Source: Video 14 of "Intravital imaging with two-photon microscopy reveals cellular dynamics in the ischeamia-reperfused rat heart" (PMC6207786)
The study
The authors open the chest of anaesthetised, ventilated rats, hold the surface of the left ventricle's anterior wall with a suction stabiliser under a coverglass, and film the living heart by two-photon microscopy, with or without ischaemia/reperfusion.

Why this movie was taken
It is the three-dimensional test of the method, on myocardial tissue in the beating heart of a GFP transgenic Lewis rat. No ischaemia is mentioned for it. GFP (green) is expressed ubiquitously. TMRE (red) labels mitochondrial membranes. The blue channel is not explained for this movie; elsewhere in the paper blue is injected dextran or second harmonic signal. One panel: a rendered box, 84.85 × 84.85 × 45.00 µm (width × height × depth), with a printed depth scale and x, y, z axes. Stacks have 3-µm z-spacing. The legend gives 0.24 frames/s, but the methods give a time resolution of 1 min for three-dimensional videos; no clock is printed.

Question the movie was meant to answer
What can be seen of the myocardial tissue in three dimensions while the heart beats, and how steady is the view between volumes?

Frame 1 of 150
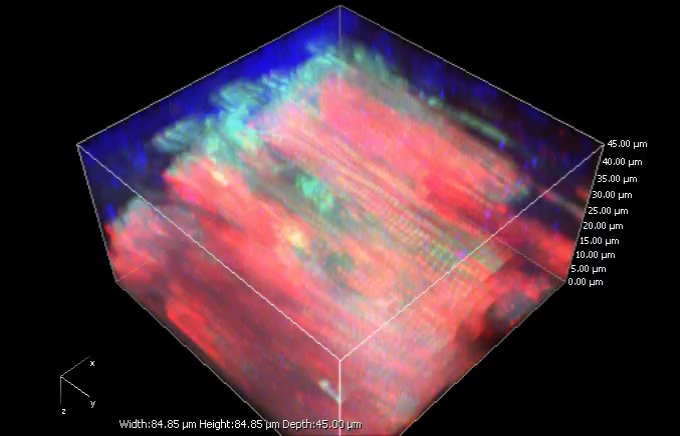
The tissue is left ventricular muscle, where rod-shaped cardiomyocytes run side by side and pull along a common axis. Mitochondria fill roughly 30–40% of a cardiomyocyte [PMC8818789] and supply nearly all the ATP for each beat, and capillaries run between the cells. TMRE, a cation, accumulates in mitochondria according to their membrane potential, while GFP should mark every cell type. No insult is described, so the test is whether this architecture can be resolved, and found again volume after volume, in a heart that keeps contracting.

At the start most myocytes appear energised: TMRE is strong along the parallel fibres, although intensity alone cannot measure potential. Fine cross-striations about 2 µm apart cross the central fibres. GFP carries them far more clearly than TMRE, so they probably show sarcomere-ordered cytosol, and their survival means motion was small while those planes were collected.

The fibres do not end where they seem to: their ends line up where the face of the volume cuts them, about 24 µm up the depth scale. Above lies GFP-rich, TMRE-poor tissue, up to about 36 µm, and the far side shows the same order. This is probably an outer layer of myocytes that loaded little dye or hold less potential; the authors' arrested heart has such a layer, with striations, over TMRE-rich muscle. GFP-rich patches between deeper fibres could be nuclei or interstitial cells. The third channel follows GFP inside the tissue, as bleed-through would, and is diffuse above it, so I would not assign it to plasma or collagen.

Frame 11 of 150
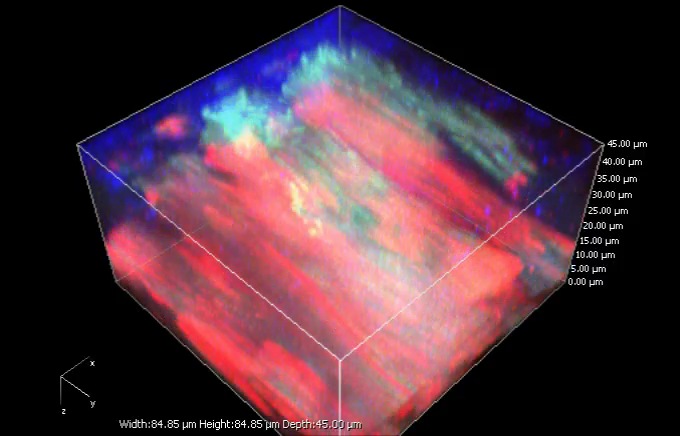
The myocytes keep their common axis and strong TMRE signal, but in a single step at frame 11 the muscle is found in a new position. The TMRE-rich fibres lie about 14 µm to the side, roughly one fibre width, and about 6 µm along their own axis, and more TMRE-bright fibre has come into the near side. Myocytes shifting into the volume explain this better than mitochondria suddenly repolarising, although a neighbouring fibre could imitate such a match. The overlying GFP-rich layer did not follow the same shift, so outer and deeper planes were probably caught at different moments of the beat or breath. Each volume is built plane by plane over many beats, so individual contractions cannot be read here.

The cross-striations of the central fibres are lost. Residual motion or a different sampled plane is likelier than sarcomere disruption, since the fibres remain straight and continuous. On the far side, the GFP-rich, TMRE-poor layer now forms a broad band parallel to the fibres, still lying outside the TMRE-rich muscle. That shape suits poorly loaded outer myocytes better than small interstitial cells, though low potential remains possible.

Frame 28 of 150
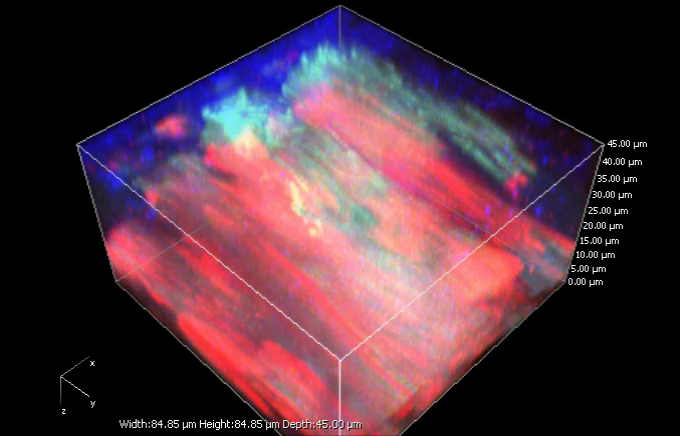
The myocardium shows no resolvable change over this interval: the myocytes keep the same outlines, TMRE pattern and neighbours, and the GFP-rich outer layer stays exactly where it was, both above the cut fibres and along the far side. Even the fine speckle of the third channel repeats. A living, contracting heart, rescanned plane by plane, would be unlikely to reproduce such detail, so these frames almost certainly show one acquired volume held on screen from frame 11 onward rather than several successive volumes.

The stillness therefore cannot be taken as evidence that the stabiliser kept the muscle fixed, nor that mitochondrial potential stayed constant. The first volume was likewise held for ten frames, so the displacement at frame 11 separates two acquired volumes and says nothing about drift in between. Steadiness has to be judged at the next real change of volume, by whether the same fibres and GFP-rich bodies can be found again.

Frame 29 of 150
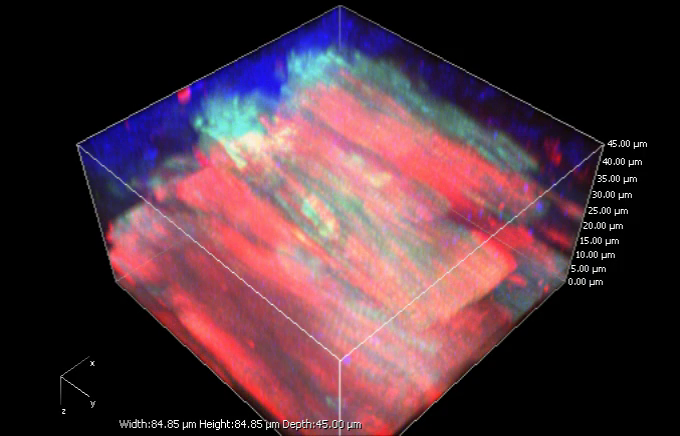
The deeper muscle has swung back: in a newly acquired volume the TMRE-rich fibres lie about 14 µm sideways from where they were held before, and on the near side they return to within about 1 µm of their place in the first volume. Movement that reverses like this fits beat or breathing caught at different phases better than steady slippage under the stabiliser. The GFP-rich outer layer, by contrast, stays within about 2 µm of its place in the previous volume. Layers shifting by such different amounts suggest planes collected at different moments, or some shear of the tissue, rather than cells migrating. The level at which TMRE-rich muscle begins has barely changed, so little net movement in depth is evident.

TMRE stays strong along the fibres, so nothing suggests a general loss of mitochondrial potential. Faint cross-banding is visible again, supporting the view that its loss was due to motion or sampling. Between central fibres a GFP-rich, TMRE-poorer core about 10 µm long lies along the fibre axis, with double-labelled spots near its two ends. A myocyte nucleus, which excludes mitochondria but has them gathered at its poles, would look like this, though an interstitial cell would fit too.

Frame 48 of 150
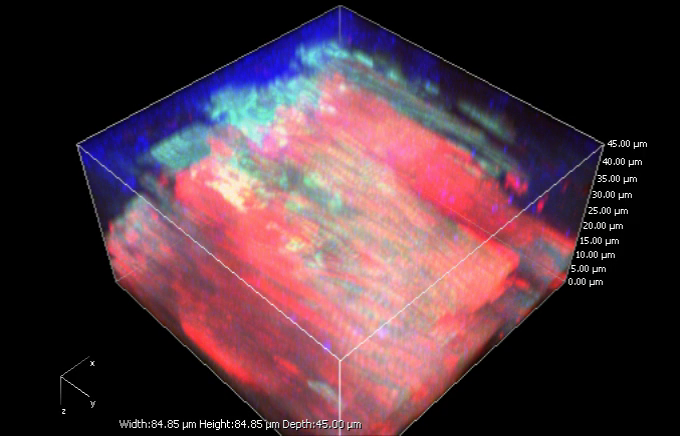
The muscle is caught in another configuration as a new volume replaces one held through frame 47. The fibres keep their axis and strong TMRE, so mitochondria still appear energised, and the TMRE-rich fibres stay close to their place in the first volume. A double-labelled patch nearly 20 µm long has appeared where the end of the volume cuts the central fibres, and the GFP-rich outer layer has broadened there. On the far side that layer now looks like thin parallel strips. Such remodelling between volumes probably reflects contraction or breathing offsetting planes collected 3 µm apart, rather than cells breaking up or moving.

Between the central fibres lie two pairs of GFP-bright bodies, each pair about 8 µm apart along the fibre axis and within about 2 µm of similar bodies in the first volume. They may be the two poles of myocyte nuclei, but which, if either, was the elongated core of the last volume cannot be decided. Cross-striations are visible again in parts of the central fibres. The blunt TMRE-bright ends nearest the edge lie along the volume boundary, so they are cuts through longer myocytes and say little about stability.

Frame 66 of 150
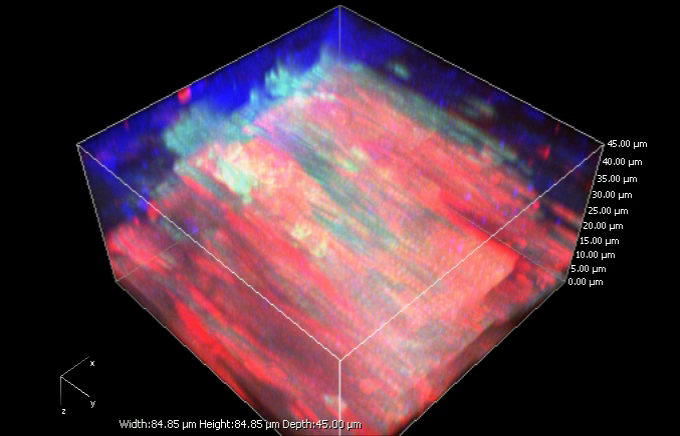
The central muscle has moved by only a few micrometres: in the volume that replaces the one held through frame 65, the double-labelled patch where the end of the volume cuts the fibres and the pair of double-labelled bodies between central fibres are both found about 4 µm to the side and about 2 µm along the axis. The two bodies keep their spacing of about 8 µm, so they behave as parts of one structure, possibly the poles of a nucleus, rather than as chance spots. The patch now shows a GFP-rich, TMRE-poor core aligned with the fibres, but an interstitial cell remains as possible there as a nucleus.

Around them the match is poorer. The GFP-rich outer layer has shrunk and split, its far-side strips have blurred, and a longer TMRE-poor strip now separates central fibres, perhaps an intercellular space or a weakly loaded myocyte. Near-side fibres look streakier, with darker gaps. Because gains and losses sit side by side and TMRE remains strong overall, contraction or breathing shifting the sampled planes explains this better than mitochondrial depolarisation. Faint cross-striations persist in the central fibres. The stabiliser thus preserves some local groups of structures better than individual cell outlines.

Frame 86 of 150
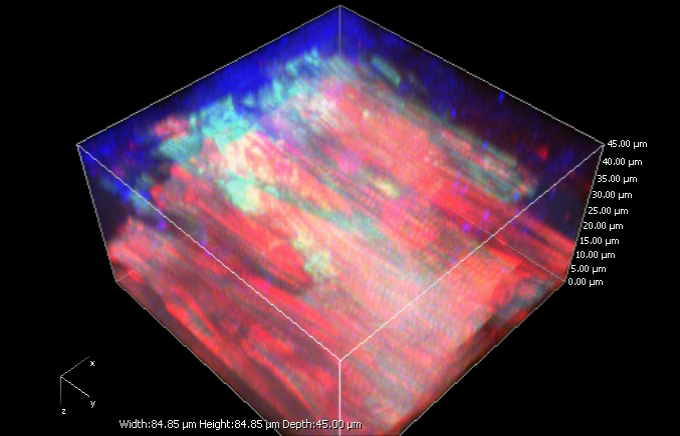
The central muscle has moved largely as a block along its own fibre axis, and a new volume, acquired after one that was held through frame 85, catches it there. The double-labelled patch where the end of the volume cuts the fibres and the GFP-rich bodies between central fibres reappear about 2–5 µm along the axis, with a sideways shift of about 2 µm. A small GFP-rich spot beyond them lies about 13 µm further along, if it is the same one. Such agreement in direction favours bulk motion, from beat, breathing or slippage, over cells moving separately. The shifts are unequal, so some tissue deformation or plane-to-plane offset probably remains.

Cross-striations are clear in the GFP signal of several central myocytes, good evidence that sarcomere order survives and that these planes were collected with little motion. The TMRE-poor strip between central fibres has narrowed, while the GFP-rich, double-labelled patch has lengthened to about 30 µm. With TMRE still strong around them, and the level at which TMRE-rich muscle begins unchanged, offsets between sampled planes explain this better than altered mitochondrial potential.

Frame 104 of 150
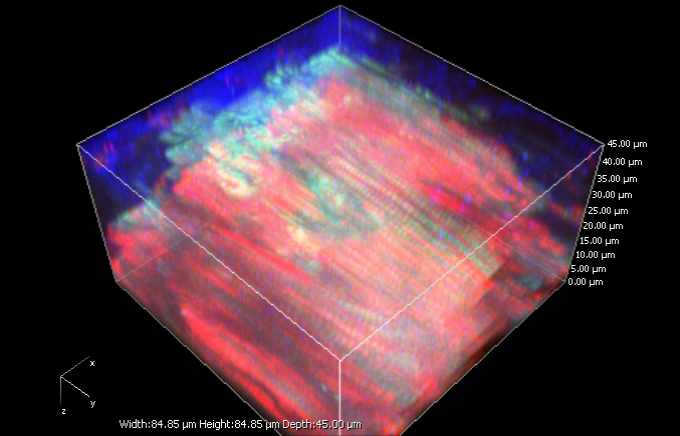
The central muscle has moved back along its fibre axis by about 5–6 µm, undoing the displacement of the last volume. The new volume replaces one held through frame 103, and in it the double-labelled patch where the end of the volume cuts the fibres returns as a curved, blunt-ended body. A shift that reverses in one step favours beat or breathing over steady slippage. The GFP pattern of the central muscle now fits the first volume best, to within about 2 µm, so the tissue can come back to nearly the same place.

The central myocytes now show their contractile order very clearly: long, regular cross-striations run across neighbouring fibres. Their spacing, about 1.8 µm, fits sarcomere repeats, and GFP shows them while TMRE hardly does, so they probably follow GFP-bearing cytosol rather than rows of mitochondria. Sharper banding most likely means these planes were scanned with little motion rather than that the cells became better ordered.

Two pairs of GFP-bright bodies lie between central fibres, close to the places of such pairs in earlier volumes. A curved GFP-rich, TMRE-poor structure passes beside them and could be a capillary or interstitial cell, or a cut through a myocyte margin. TMRE remains strong, giving no sign of widespread depolarisation.

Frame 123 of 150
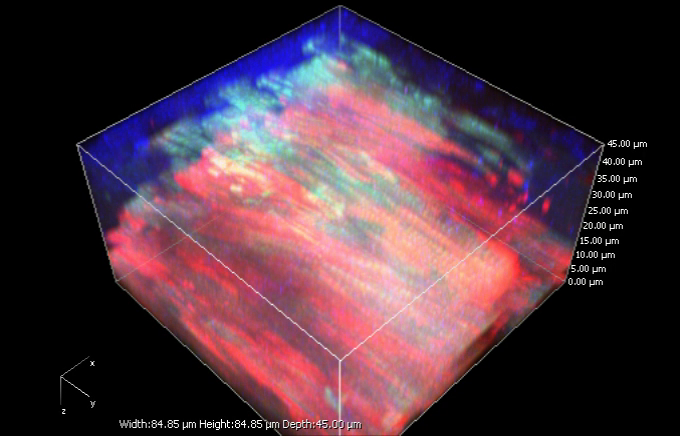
The muscle is again sampled in a different configuration: the volume held through frame 122 has been replaced, yet the myocytes keep their axis and TMRE stays strong along most of them. The deeper fibres now resemble those of frame 11, about 12 µm to the side of their place in the first volume, and the GFP-rich outer layer resembles that volume too. Return to an earlier position favours reversible movement with beat or breathing over steady slippage.

This time the sideways position comes with clear sarcomere order: cross-striations about 2 µm apart are regular in the GFP signal of the central fibres and continue into fibres that run slightly askew. Their absence at frame 11 was therefore probably motion or sampling rather than a change in the myofibrils.

The curved GFP-rich structure between central fibres is no longer recognisable, so it may have been a chance combination of planes rather than one cell or capillary. A pair of GFP-bright bodies lies nearby, about 7 µm apart along the fibres. The double-labelled patch where the end of the volume cuts the fibres is found again, but broken into speckles. On the far side, discrete TMRE-bright spots lie beside the GFP-rich strips; they could be mitochondria-rich myocyte pieces cut by the volume, though loaded non-muscle cells are possible.

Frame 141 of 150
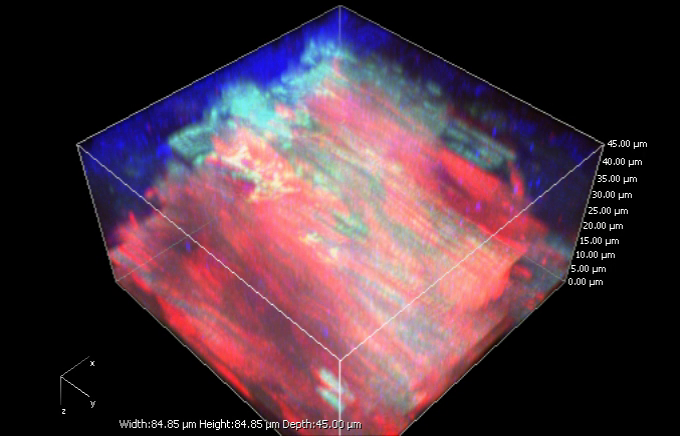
The muscle is caught in another configuration, but this is the smallest change between volumes in the movie: the fibres keep much the same arrangement as in the volume held through frame 140. Central myocytes still show fine cross-striations across neighbouring fibres, carried by GFP, so sarcomere order remains visible to the end.

On the far side, a more continuous TMRE-bright fibre lies near the place of the discrete spots. If it is the same tissue, those spots were probably pieces of a myocyte broken up by offset planes, which makes loaded non-muscle cells less likely. The GFP-rich strips outside it now form a compact, finely lined body, part of the TMRE-poor outer layer. Its lines lie about 3.5–4 µm apart, close to the 3-µm spacing of the planes, so they could be one edge repeated in shifted planes rather than internal structure, and I would not call it a vessel.

The double-labelled patch where the end of the volume cuts the fibres is found again as a branching mesh. Between central fibres a pair of double-labelled bodies about 7 µm apart lies within about 4 µm of the pair at frame 66, so this structure survives repeated movement. TMRE varies between near-side fibres but stays strong overall, so widespread depolarisation remains unsupported.

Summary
In the left ventricular wall, aligned cardiomyocytes pull along a common axis. Their mitochondria hold the membrane potential that concentrates TMRE and drives ATP synthesis. That axis and strong TMRE persisted in every volume, and average TMRE over the central fibres varied by only about 5%, with no sign of widespread depolarisation, although TMRE is not calibrated and the display is near its ceiling. The muscle is layered: TMRE-rich fibres reach about 24 µm on the depth scale, and GFP-rich, TMRE-poor tissue lies over them to about 36 µm. The movie holds nine volumes, changing at frames 11, 29, 48, 66, 86, 104, 123 and 141 and each full one shown for 18–20 frames. Neither beat frequency nor speed can be read.

Displacements reversed. The deeper fibres lay about 14 µm to the side at frame 11 and back at frame 29, and the central muscle moved about 4 µm along its axis at frame 86 and returned by 5–6 µm at frame 104. Cross-striations were visible in GFP in every volume except that of frame 11, and only faintly at frame 29. Sarcomere order was therefore preserved, with variable motion or sampled depth, probably from beat and breathing.

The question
The movie answers it largely. Parallel myocytes, TMRE differences between fibres, a TMRE-poor outer layer and sarcomere-like banding can be seen in the beating heart, with banding best at frames 1, 104 and 123. Capillaries and non-muscle cells cannot be securely identified. Depth is steady: on the face cutting across the fibres, the level at which TMRE-rich muscle begins varies by less than one 3-µm step. Across and along the fibres, structures are usually found again within about 5 µm, with excursions of up to about 14 µm. Fine outlines are not reliably followed, partly because planes within one volume are offset. The stillness between changes is a held volume and is no evidence of stability. Without a clock or a record of beat and breathing, the cause and rate of displacement remain unresolved.

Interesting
First, the tissue returns to recurring positions. Deeper fibres at frames 1, 29 and 48 share one place, and those at frames 11, 86 and 123 another about 12–14 µm to the side; the GFP pattern at frame 104 fits frame 1 within about 2 µm. This favours reversible motion over steady slippage. Confidence is moderate, because neighbouring fibres are about that wide and could be mistaken for one another; ECG- and ventilator-gated volumes, with registration, would test it.

Second, the GFP-rich, TMRE-poor tissue is a continuous outer layer about 12 µm thick. In the authors' arrested heart the surface layer is striated myocytes with the same labelling, so outer myocytes are the best reading here. Whether they are poorly loaded, have low potential from handling, or something else is open. A potential-independent mitochondrial dye, an uncoupler and a membrane marker would separate these.

Third, banding of about 1.8–2.2 µm, carried by GFP and hardly by TMRE, is close to the 1.90–2.15 µm sarcomere length reported in arrested mouse hearts [PMC6126089]. I am fairly confident that it reflects sarcomere order, less so of its exact length in this oblique view. Gated fast line scans and a sarcomere marker would test this.

Fourth, pairs of GFP-bright bodies 7–8 µm apart along the fibres recur in several volumes. They may be the poles of myocyte nuclei; a nuclear dye would decide.

